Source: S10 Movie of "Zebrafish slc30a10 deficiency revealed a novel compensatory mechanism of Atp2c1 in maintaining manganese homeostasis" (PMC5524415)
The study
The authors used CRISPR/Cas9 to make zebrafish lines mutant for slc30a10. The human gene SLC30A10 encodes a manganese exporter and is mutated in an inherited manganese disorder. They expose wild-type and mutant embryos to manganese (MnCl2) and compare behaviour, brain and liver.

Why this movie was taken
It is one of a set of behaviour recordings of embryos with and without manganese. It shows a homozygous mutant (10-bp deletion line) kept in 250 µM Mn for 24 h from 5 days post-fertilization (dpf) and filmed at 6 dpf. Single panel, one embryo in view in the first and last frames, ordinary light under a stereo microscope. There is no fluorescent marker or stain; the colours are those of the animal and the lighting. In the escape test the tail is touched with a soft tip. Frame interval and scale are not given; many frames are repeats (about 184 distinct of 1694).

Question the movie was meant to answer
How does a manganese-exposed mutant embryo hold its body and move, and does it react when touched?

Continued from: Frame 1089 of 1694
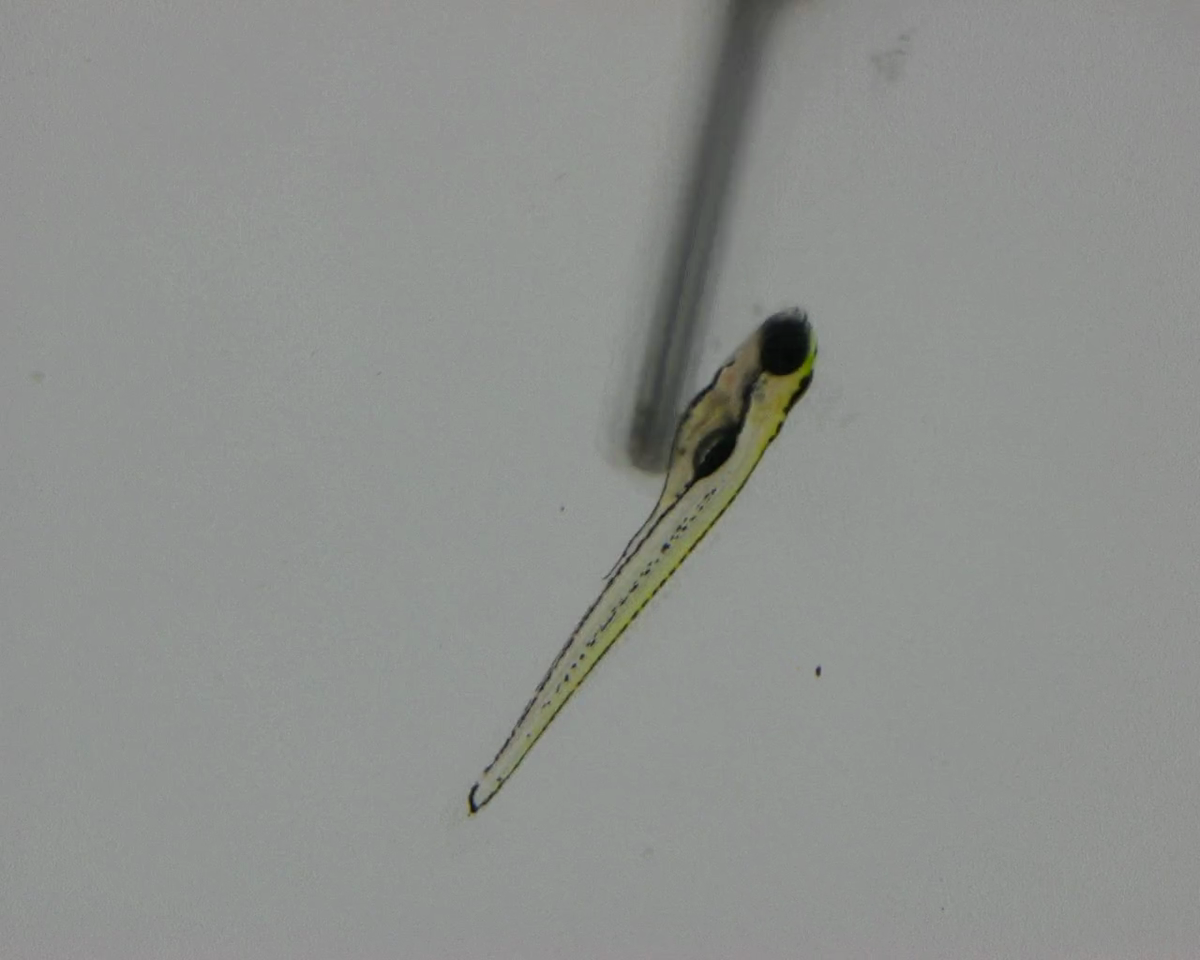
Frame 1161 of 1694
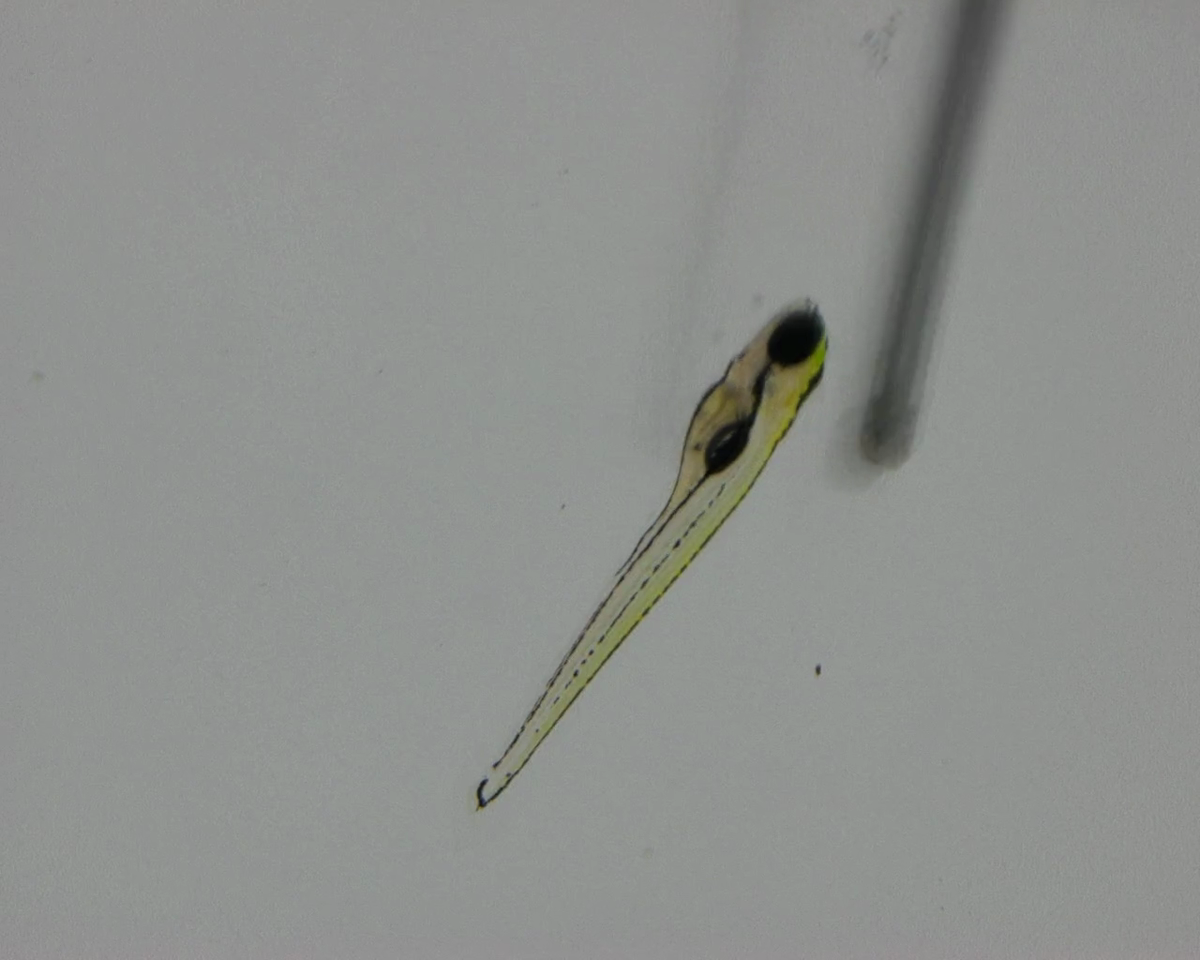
The larva answers the belly-side tip with only a small shift, then lies still on its side. Around frame 1113 its whole body appears at two blended positions, and by frame 1125 it has settled slightly toward its back and head end, with the trunk still straight. Head and tail tip move together, as expected if the tool or the water it displaces nudges a stiff body. A weak muscle twitch could add a little forward thrust, but there is no C-bend or sustained tail beating to carry the larva away.

The flank pigment now forms a cleaner single row, so the nudge has probably rolled the trunk slightly without turning the back up. The larva then holds this pose while the tool crosses to its back side and stands clear of the skin. This extends the failed recovery: tilt still evokes no visible righting, although the site of the vestibular or motor fault remains unknown.

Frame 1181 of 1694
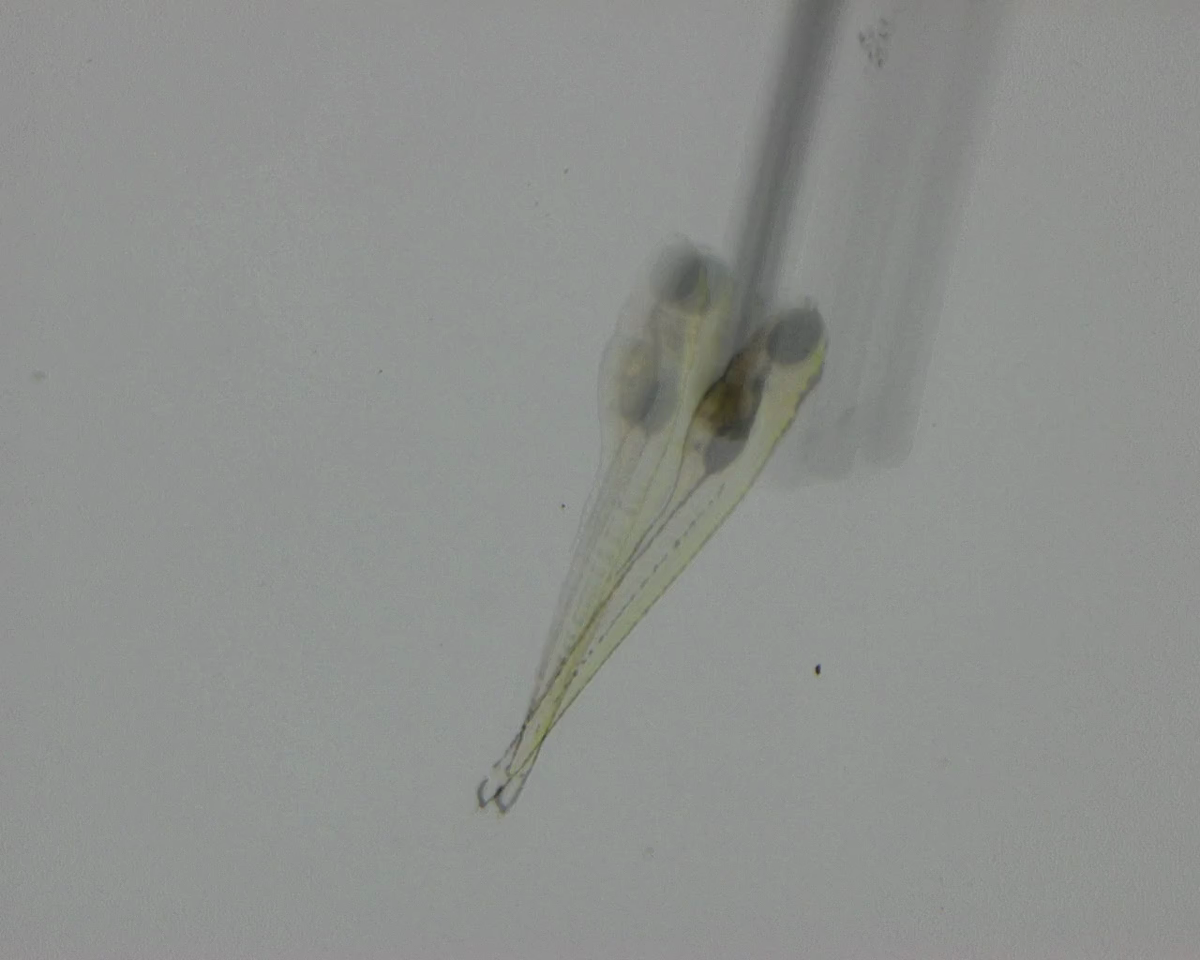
The larva takes a firm push against its back, just behind the head, and again turns like a stiff rod instead of escaping. It lies still as the tip closes in, then its head and belly swing away from the tool, belly side leading, while the tail tip moves slightly the opposite way. That opposite motion puts the pivot near the rear of the body, as expected if the notochord keeps the trunk straight and water drag resists the turn. A Mauthner-driven C-bend would carry head and tail toward the same side.

Moving away from the stimulus could also reflect an escape, and the blended poses could hide a brief contraction, but none of the overlapping outlines is strongly curved. The belly bulge stays in profile, so the push has not brought the back up. The tool is still over the trunk's earlier position, so whether a delayed response or righting follows remains open.

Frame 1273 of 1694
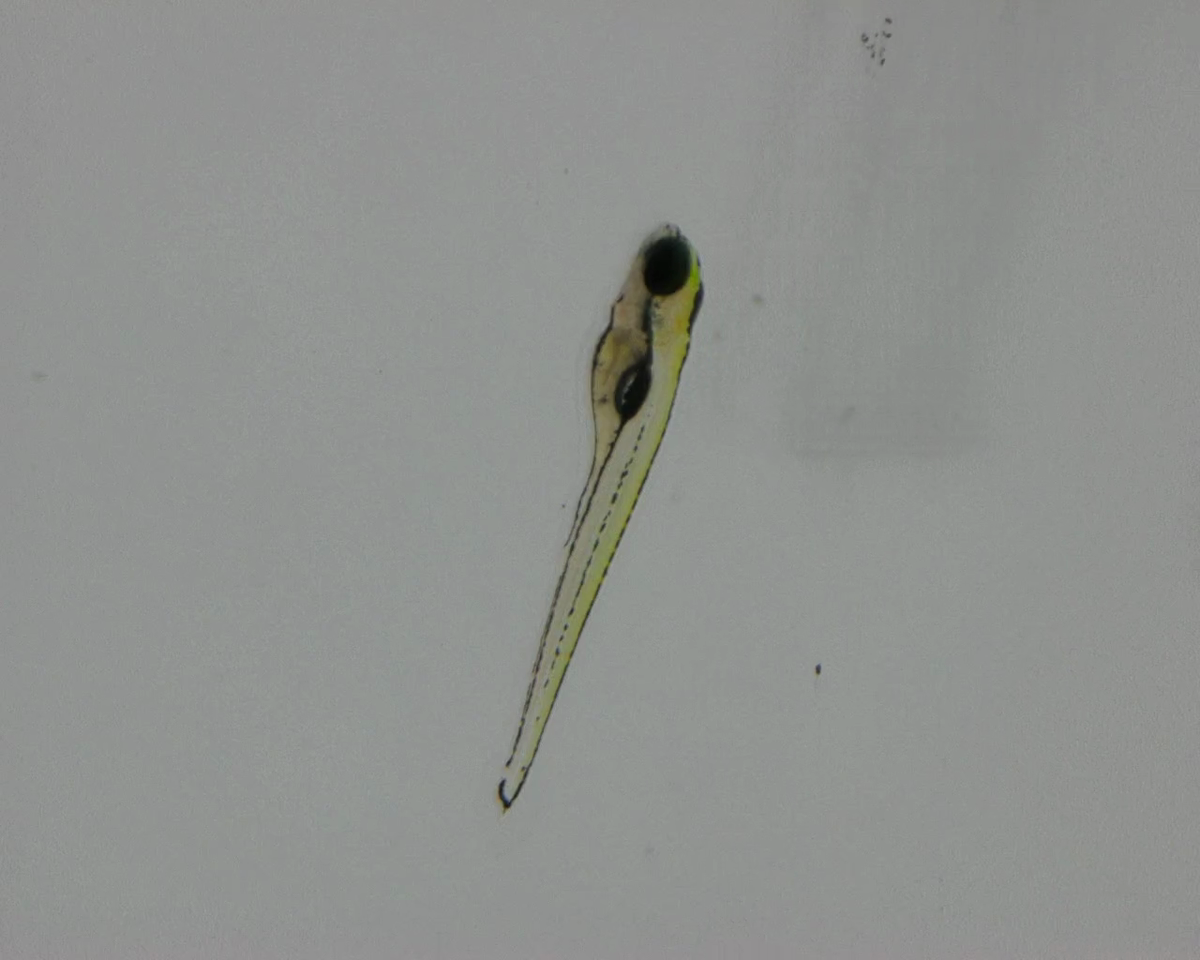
The larva shows neither the delayed escape nor the righting left open after the push. By frame 1196 its whole body has settled straight at the new angle, and the tip lingering close to its back then shifts the head only slightly further. As the tool withdraws, head, trunk and tail tip hold still, with no C-bend, tail beat or swim-off. Movement that stops when the push stops fits passive turning better than muscle-driven escape, though a very brief twitch could be lost in blending.

With the tool clear, this is a cleaner posture test than the last: the eye, gut and dark-rimmed swim bladder stay in profile, so the larva remains on its side. Its otoliths should be reporting that tilt, yet no corrective trunk movement follows. Failed righting and failed touch escape together could reflect a shared weakness in hindbrain or spinal motor output, or in muscle, but separate sensory faults remain possible. The stillness does not show which cells manganese has affected.

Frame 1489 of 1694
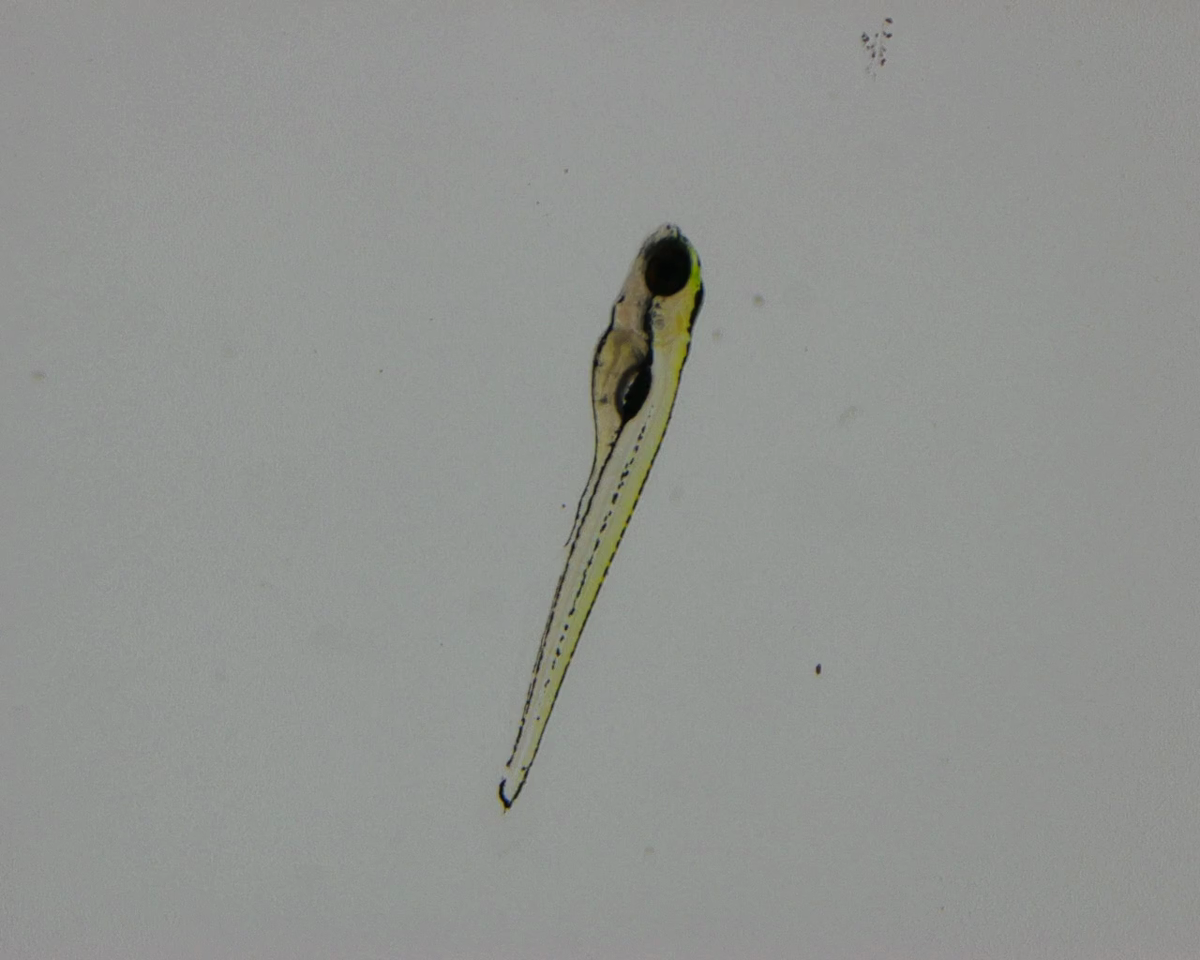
The larva stays on its side with the tool gone altogether, the longest undisturbed stretch since it was tipped over, and neither rights itself nor swims. The eye, swim bladder and tail tip keep their positions to within a fraction of one per cent of body length, so contact or water pushed by the tool can no longer be what holds it there. This extends the failed recovery, and a delayed response to the last push becomes unlikely. Post-touch freezing is a weaker explanation, because the larva was equally still before any touch. Many frames are repeats, though, so the real duration of this rest is uncertain.

The larva is alive: at the throat, where the heart lies in front of the liver and gut, the body wall pulses regularly, about once every 56 frames, while the tissue around it holds still. This is almost certainly the heartbeat, though its true rate cannot be given without the frame interval. Cardiac muscle therefore keeps working while swimming muscle is silent, which makes death an impossible explanation and fits a functional loss of motor drive or muscle response.

A rounded outline behind the eye is probably the otic vesicle, and a small round body inside it may be an otolith. If so, the inner ear has formed, but its hair cells and vestibular output cannot be judged here. The trunk remains clear and straight, without obvious tissue breakdown; milder general illness from manganese remains possible.

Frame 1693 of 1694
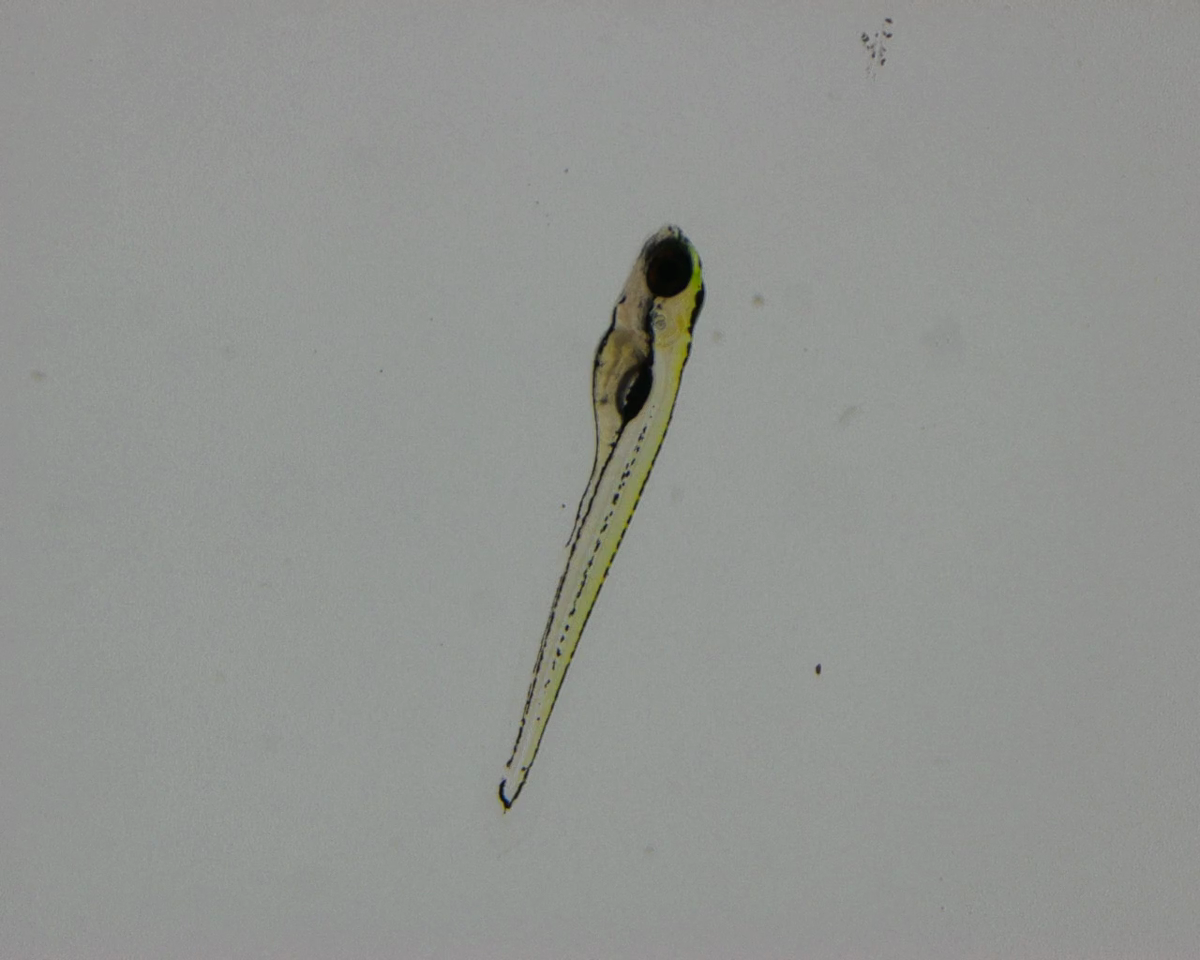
The larva ends the recording on its side, still making no righting movement or swim bout. The eye, swim bladder, trunk and tail tip keep their positions apart from a tiny drift of the head, and the throat still pulses with the heartbeat, although many frames are repeats and the real duration is unknown. This confirms that neither posture nor spontaneous swimming returns before filming stops, in an animal whose heart is working.

Across the movie, the larva moved almost only when pushed, and no touch drew a recognisable C-bend or swim-off. It could rest apparently back-up once turned, but did not recover after being tipped over. That pattern fits a weakness in shared motor output, from hindbrain through spinal motor neurons to muscle, or combined vestibular and touch defects. In the study's companion recordings, touched larvae among untreated mutants and manganese-exposed wild types dart away, so the mutation together with the manganese is the most plausible cause. This single animal still cannot show which tissue failed or exclude illness secondary to manganese.

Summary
A larval zebrafish stays back-up when otolith signals, relayed through vestibular circuits, drive corrective trunk and fin movements. It escapes touch when sensory neurons recruit hindbrain and spinal motor circuits. This slc30a10 mutant, probably manganese-overloaded, showed neither response recognisably. Before clear contact (frames 1 to about 600) it rested tilted by roughly 30 degrees and still, apart from a brief bow of the trunk toward the tool (about 496-520) that was probably passive.

Clear contact by frame 633 pushed the tail aside and rolled the body back-up. The larva then rested even-eyed without support from the tool (frame 677). Further tail pushes (725-849) turned it in steps and rolled it slightly, each turn ending when the push ended. A shadow or tip over the head (873-917) drew no startle.

Front-body contact (from about 976 to 1089) tipped it fully onto its side for the first time, and a push against its back (1181-1196) swung it like a stiff rod. With the tool gone, it stayed on its side through frame 1693, its body still but its heart beating. Frame interval is unknown, so real durations are too.

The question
Largely answered. The larva holds its trunk straight and makes no recognisable swim bout. Its posture varies with how it was last pushed: partly tilted at first (frames 1-604), apparently back-up (677-964), then on its side without righting itself (1057-1693). That suggests that dish support, more than active balance, sets its posture.

Touch moves the larva without an evident escape: see frames 633-677, 725-849 and 1181-1273. Blended frames could hide a brief twitch. In the companion recordings, touched untreated mutants and manganese-exposed wild types dart away, so neither the mutation nor the metal alone abolishes escape. This movie cannot locate the fault in sensory neurons, brain or muscle. The regular pulse at the throat rules out death, but not milder illness.

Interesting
1. The heart beats regularly while the body lies still (about one pulse per 56 frames, 1297-1684). Cardiac muscle therefore keeps working when swimming does not start, which points to lost motor drive or skeletal muscle response. The pulse is fairly certain; the interpretation is a guess. Record from Mauthner cells and motor nerves during touch, stimulate muscle directly, and measure heart rate against controls at a known frame rate.

2. This larva shows no tremor: before touch its head moves by less than a tenth of a pixel, whereas another mutant given the same manganese, in the companion tremor movie, sways by several pixels. Stillness and tremor could be stages of one disorder or different outcomes of it; the contrast is clear, but rests on two animals. Film the same larvae repeatedly through exposure.

3. The swim bladder looks gas-filled throughout (dark oval at 1, sharp at 1089 and 1693), yet the larva does not stay upright. Larvae inflate it by swimming up to take in air (PMC10281257), so this one could probably swim before or early in exposure. Healthy larvae correct a roll with a small bend near the bladder (PMC10006170), and none was visible here. Inflation is fairly certain; the timing is a guess. Tilt such larvae in a controlled way, before exposure and after chelation, and image the vestibular neurons and the muscles beside the bladder.

